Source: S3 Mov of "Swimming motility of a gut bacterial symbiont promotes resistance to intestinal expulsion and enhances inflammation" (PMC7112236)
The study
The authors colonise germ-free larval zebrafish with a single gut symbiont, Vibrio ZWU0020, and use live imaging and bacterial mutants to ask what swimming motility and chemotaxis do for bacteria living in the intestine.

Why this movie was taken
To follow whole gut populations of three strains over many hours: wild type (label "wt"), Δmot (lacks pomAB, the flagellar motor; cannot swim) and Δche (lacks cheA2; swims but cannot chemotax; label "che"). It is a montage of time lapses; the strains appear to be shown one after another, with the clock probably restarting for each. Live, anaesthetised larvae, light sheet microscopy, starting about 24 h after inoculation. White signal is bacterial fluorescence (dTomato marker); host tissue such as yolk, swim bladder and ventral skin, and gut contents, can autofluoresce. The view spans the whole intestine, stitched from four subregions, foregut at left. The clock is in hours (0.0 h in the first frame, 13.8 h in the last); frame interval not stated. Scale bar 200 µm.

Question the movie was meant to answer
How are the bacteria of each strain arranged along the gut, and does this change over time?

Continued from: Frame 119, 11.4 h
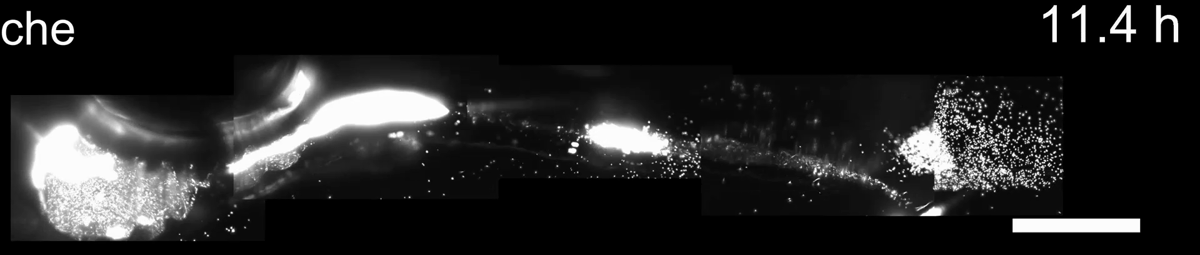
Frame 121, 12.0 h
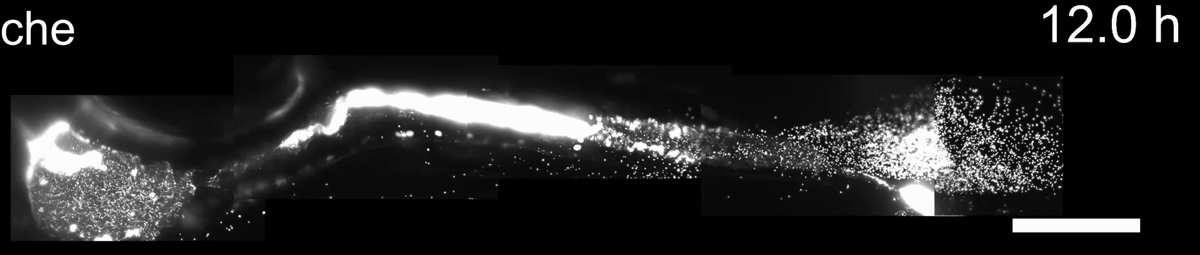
The Δche gut expels the broken-off piece, then pulls the main midgut mass into the space it left. Within 18 min the separate mass disappears and leaves scattered clumps, while a large mass appears at the vent and persists. If it is the same material, it travelled roughly 450 µm. Outside, the specks headward of the vent, which had cleared at 11.4 h, are back at their earlier extent by 11.7 h. Such a fast, complete return suggests that fluid around the larva displaced and restored them, rather than that the new expulsion alone enlarged the cloud.

The midgut mass then accelerates: its leading end advances about 85 µm by 11.7 h and another 145 µm by 12.0 h, while its headward end follows more slowly. It therefore stretches and thins, as expected of a cohesive, probably mucus-bound mass drawn out by peristalsis. Ahead of it, clumps form two rows, perhaps along opposite gut walls.

The link to the bulb has thinned to faint specks and the core has shrunk, so upstream supply is probably weakening, though the dispersed pool persists. The swim bladder curve fades as the mass leaves, supporting scattered light.

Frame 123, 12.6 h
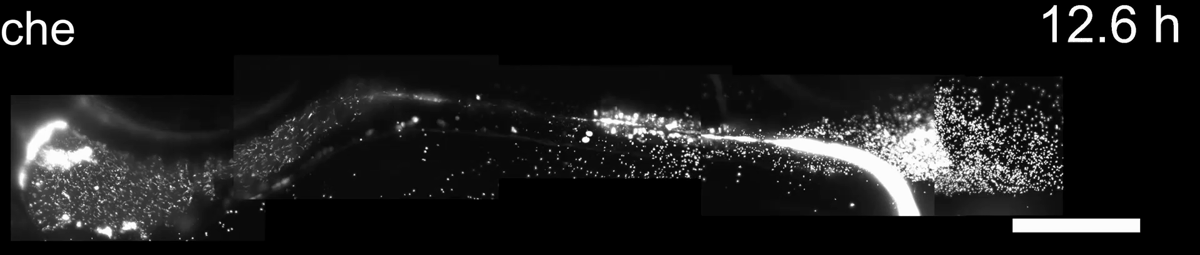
The Δche gut has just expelled nearly the whole midgut mass, the largest loss yet in this larva. By 12.3 h its leading end had advanced only about another 90 µm. Within the next 18 min the midgut empties, and a tapered column fills the hindgut and curves out ventrally at the vent, where its end leaves the field. If this is the same material, its trailing end moved roughly 700 µm. As in Δmot, a long creep ends in sudden passage, which fits strong contractions dislodging a cohesive, probably mucus-bound mass. The column stays intact and the outside cloud hardly grows.

Unlike Δmot, Δche keeps a dispersed pool upstream. It reaches past the bulb exit by 12.3 h, and by 12.6 h fine, partly elongated specks, probably single cells, fill a widened anterior midgut. Relaxation of the gut and undirected swimming could both spread them, so my warning of weakening upstream supply was premature. The core has shrunk again, however, so the reserve may be smaller.

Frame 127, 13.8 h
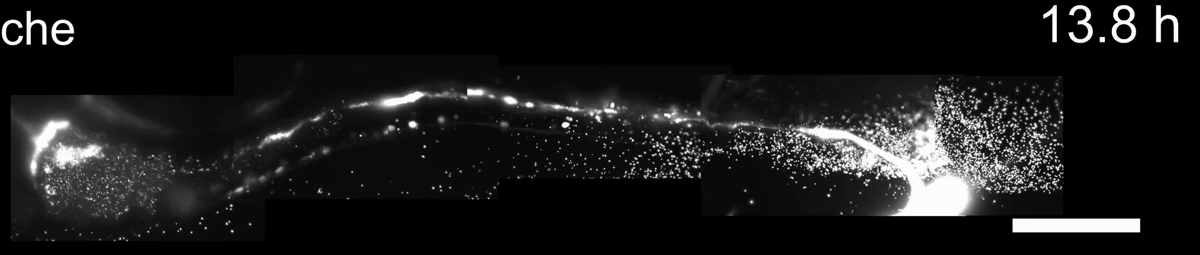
The Δche gut goes on extruding the expelled mass while starting to build its replacement. The hindgut column thins from its headward side and bends beyond the vent, where its outer part leaves the field. A rounded mass enters the field beside it at 12.9 h and lies against the column, over 100 µm wide, by 13.8 h; it may be the column's coiled outer end or the mass expelled at 11.7 h. Expulsion was still under way at 12.6 h, not nearly complete as I wrote, and some of the column is still in the hindgut at the end. It stays a cord outside the body, supporting cells bound together, probably by mucus.

Upstream, the speckled cells in the anterior midgut collapse within 18 min into a thin strand with clumps. These thicken into a mass about 125 µm long by 13.5 h, then stretch into a train of fragments, which fits peristaltic gathering more than growth. The bulb's large clumps vanish after 13.2 h and its pool dims, probably feeding the strand, so the reserve is shrinking after all.

In these single larvae, Δche thus combines a dispersed bulb pool, like wild type, with Δmot-like cycles of aggregation and loss: undirected swimming delays clearance without preventing it.

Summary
The larval gut moves material tailward by peristalsis, so a resident population lasts only if growth and retention offset expulsion. Wild-type cells began as a dense bulb core with a strand in the anterior midgut (0.0 h). A dispersed haze spread through the bulb by 1.5 h, joined the midgut band and stayed. Thin strands extended distally by 9.6 h, but gut contraction reshaped them within minutes. Δmot cells, unable to swim, mostly left the bulb by 2.1 h and packed into an aggregate at the midgut entrance. It stayed lodged until most of it was expelled between 5.4 and 5.7 h; a remnant regrouped by 7.2 h, broke up at 10.5 h and was carried down the midgut by 12.9 h. Δche cells kept a dispersed bulb pool yet repeatedly fed midgut masses, with expulsions around 3.0–3.3, 6–7, 9.9 and 11.7 h and the largest at 12.6 h. By 13.8 h their pool and core had shrunk. Mucus and peristalsis probably bind and move the aggregates, but neither was imaged directly.

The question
The movie answers the question partly: arrangement and its change are clear, causes are not. Wild type is foregut-centred, with a dense core and dispersed pool that persist (0.0–10.5 h). Δmot is clumped and shifts tailward in halting steps and sudden losses (5.4–5.7, 10.5–12.9 h), leaving the bulb almost empty of resolvable cells. Δche is intermediate: dispersed cells in the bulb, cohesive masses in the midgut, and pulsed loss (7.2, 12.3–13.8 h). This suggests that swimming keeps cells dispersed upstream and that chemotaxis helps retain them. Each strain appears here in one larva, but the study's companion animation (S4 Mov), which plots several larvae per strain, agrees: wild type stays foregut-centred and mostly planktonic, Δmot is centred farther back, and by 6.9 h all four Δche populations are centred near the midgut with about a tenth or less of their cells planktonic. The Δche pool is therefore probably a minority of its population. Starting states differ, saturation hides abundance, fading mimics shrinkage of the wild-type core, and smooth bulb haze, also seen in the nearly empty Δmot bulb, may be partly autofluorescence. Individual swimming is not resolved.

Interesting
1. Aggregates stay lodged or creep for hours, then cross much of the gut within one frame interval. In other larvae, strong muscle calcium events beside a bolus recur about every 3 min (PMC8821699), so contractions should be frequent and the rare step may be dislodging. Aeromonas aggregates also collapse suddenly, apparently through gut motility (PMC4961409). I am confident of the jumps, less of the cause. Fast imaging of gut wall movement alongside bacteria, or Δmot in larvae with impaired enteric neurons, would test it.

2. Δmot remnants reassemble near the midgut entrance (6.0–7.2 h), where the Δche mass also gathers. This region may be a mechanical or mucus trap. I am moderately sure, given two larvae. Labelling mucus and tracking inert beads of aggregate size would show whether the site traps any particle.

3. Δche appears to divide into a dispersed bulb pool and an exported midgut mass, the pool sometimes dimming as the mass grows (10.5–11.1, 13.2–13.8 h). The bulb may reseed each aggregate. I am moderately sure that cells transfer; growth could contribute. Photoconverting bulb bacteria and following their descendants would separate the two.

